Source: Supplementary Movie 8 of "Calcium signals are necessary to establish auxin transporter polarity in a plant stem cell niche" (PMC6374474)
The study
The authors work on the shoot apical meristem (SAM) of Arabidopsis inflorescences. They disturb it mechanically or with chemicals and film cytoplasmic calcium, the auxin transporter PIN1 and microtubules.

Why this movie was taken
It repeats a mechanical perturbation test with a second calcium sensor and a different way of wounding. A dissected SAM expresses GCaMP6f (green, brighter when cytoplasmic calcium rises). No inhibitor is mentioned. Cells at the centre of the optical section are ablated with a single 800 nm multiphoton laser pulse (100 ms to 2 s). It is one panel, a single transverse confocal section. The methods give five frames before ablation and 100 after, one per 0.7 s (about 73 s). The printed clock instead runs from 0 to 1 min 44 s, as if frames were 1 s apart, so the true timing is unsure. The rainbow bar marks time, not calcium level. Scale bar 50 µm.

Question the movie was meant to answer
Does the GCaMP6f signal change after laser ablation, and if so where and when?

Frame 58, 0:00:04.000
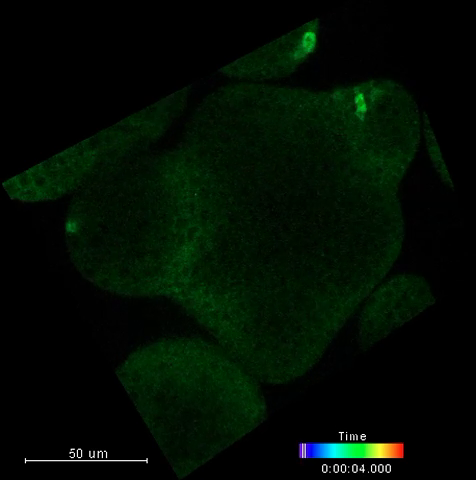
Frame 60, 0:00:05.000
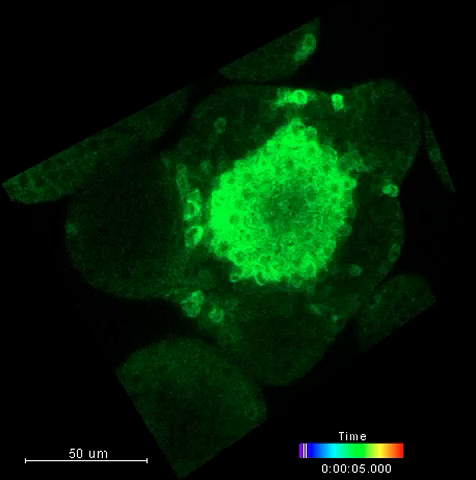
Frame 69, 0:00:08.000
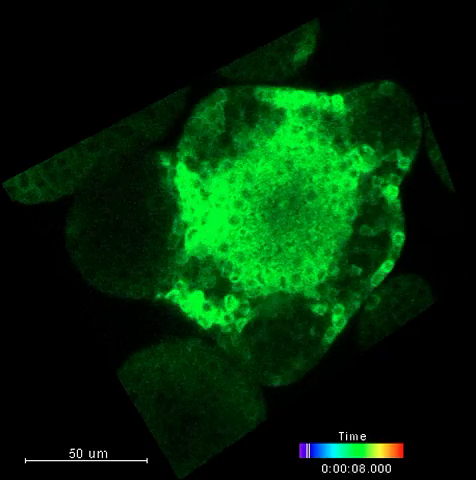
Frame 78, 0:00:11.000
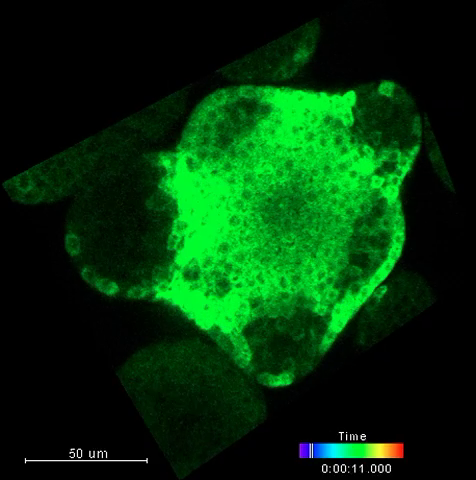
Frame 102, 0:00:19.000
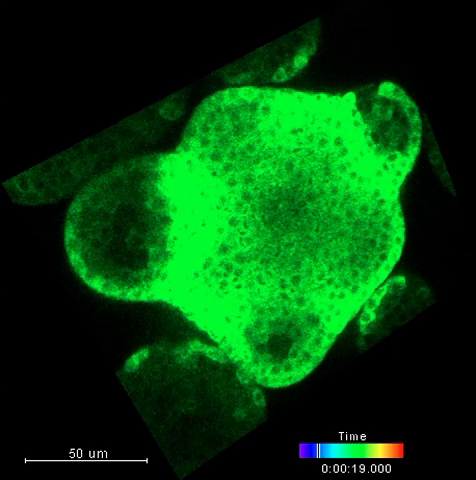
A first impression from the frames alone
Calcium responsiveness looks patterned by organ and boundary domain rather than by distance from the wound. Seen: at 8 to 12 s the front is not round. Boundaries fill early, while discrete dark sectors stay unresponsive in the upper-left bulge, the right-hand flank and the lower primordium, each with a lit outer edge. They join by about 16 to 19 s. Cells farther from the centre, in boundaries and at margins, respond before these nearer cells. Inference: the late sectors may be incipient or young organs, and the early ones boundary domains with different wall stress, cell shape, auxin status or channel content. That would make the wave a readout of the meristem's developmental map. Uneven sensor level, depth and paths outside the section are the main alternatives.

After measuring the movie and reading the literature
Wound calcium rise reaches some organ creases early
In one wounded shoot tip, the calcium rise spreads mainly with distance, but four creases between organs light up before organ interiors that are no farther away, perhaps only because a curved, three-dimensional tissue is seen in one slice.

After a laser wound at the centre of one Arabidopsis shoot tip, calcium rises outward. The first reader proposed that this wave follows the map of organs and boundaries rather than distance. That is too strong.

Distance is the main predictor: rank correlation with arrival is 0.76-0.80. Direction seemed to add something against a simple shuffle, but that excess disappears when each distance ring is rotated whole (p = 0.29). A pattern across the whole tip is therefore not shown.

What survives is local. The front is visibly uneven. In the first frame after the pulse, eight separate lit groups lie 33-51 um from the centre of the patch; the same detector finds none in three earlier frames. At hand-placed sites, creases rise before organ or flank cores that are no farther away in 6 of 6 pairs, by every one of four measures, including cell-scale contrast, which resists haze. For example, the lower-left crease reaches half its peak at acquired frame 2 and the lower primordium core, at a similar distance, at frame 17. These pairs share four creases in a single tip. Outer margins are earlier than nearer cores in 10 to 15 of 17 pairs, depending on the measure.

Other parts weaken. Organs seem to fill from rim to core in 5 of 5 regions at half-peak, but by contrast only in 1 of 5, with two ties and two reversals. The right flank rises slowly rather than late. None of the sectors is unresponsive. Frames are 0.7 s by the Methods or 1 s by the clock.

The cause is untested. I favour a mostly distance-dependent wave in a curved tissue cut by one slice, with some creases reached by routes out of the plane (about 50%). Brightness, haze and clipping come next (about 25%): creases start brighter and saturate, yet their lead survives own-peak, doubling and contrast measures. True differences in cell sensitivity are possible (about 15%); boundaries are mechanically and genetically distinct. Separating these needs z-stacks, a boundary marker and a moved wound. Of five other movies opened, none tests the pattern; rim leads in Movies 7 and 9 are partial and inconsistent.

The source paper cites the movie only as similar to its other sensor's wave. Its figures that I viewed show pipette or pressing experiments and speeds by direction. Opened papers describe diffusing wound signals and laser-triggered root waves. What remains new is small: early creases in one meristem.

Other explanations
A. Brightness, haze, display clipping and slow rise (about 25% as main cause). For: creases are brighter before wounding (29-45 vs 14-25) and reach about 250; late zones have low peaks (partial correlation with delay -0.48 and -0.57); rim/core and right-flank contrasts largely vanish in the haze-resistant measure. Movie 4, same sensor, also has a persistently bright crease-like band (322 vs 149). Against: creases remain earlier in 6 of 6 pairs by all four measures; baseline adds nothing to distance in a linear fit; left margin and core have nearly equal baselines (20 and 19) but half-rise at 10 and 22.

B. Boundary and organ cells differ in responsiveness (about 15%). For: the 6 of 6 crease pairs; boundaries are mechanically stressed with distinct STM expression. Against: one tip, 4 creases, sites chosen by shape after seeing the movie, no marker; directional structure fails the ring-rotation test (p = 0.29). Needed and not possible here: identity marker, repeat wounds at another site, z-stacks.

C. Wound agent outside the tissue, pressure from the pulse or stray light (about 10%). For: scattered early cells and some margins. Against: no direct evidence; the pulse interval was not imaged.

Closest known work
Nearest: PMC6374474 (source, opened): the same movie, described as a wave; pipette waves slow from about 2 to 0.5 um/s. Left as new: early creases versus no-nearer cores in this one tip.
PMC9586480 (passages opened): local wound waves in cotyledons explained by apoplastic diffusion of amino acids via GLR3.3; different tissue, no organ-domain timing in passages read.
PMC12187931 (passages opened): calcium waves after single-cell laser ablation in roots; same trigger, different organ.
PMC4666715 (passages opened): saddle-shaped, stressed boundary with distinct STM expression; no calcium wave in passages read.
PMC8904797 (abstract only): concentric calcium waves around trichomes.
Nine searches (16, 17, 18, 24, 25, 31, 32, 34, 35) returned no boundary-first wound calcium in a shoot meristem; a limited search cannot prove absence.

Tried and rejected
'Set by domain rather than distance': rejected; distance dominates. Tip-wide directional pattern: passed a lenient shuffle, failed ring rotation, p = 0.29, so dropped. General rim-inward rule: dropped; 1 of 5 by contrast, and no lead near the wound in Movie 7. 'Unresponsive' sectors: rejected. Right flank as a late sector: not supported by contrast. Brightness as sole cause: not enough for the 6 of 6 crease pairs. Repeated frames and spontaneous pre-ablation spikes as sources of the pattern: unlikely (detector 0, 0, 0 before and 8 after). Regression with peak raised R2 to 0.74-0.80, but peak is itself a clipped response, so not used as proof.

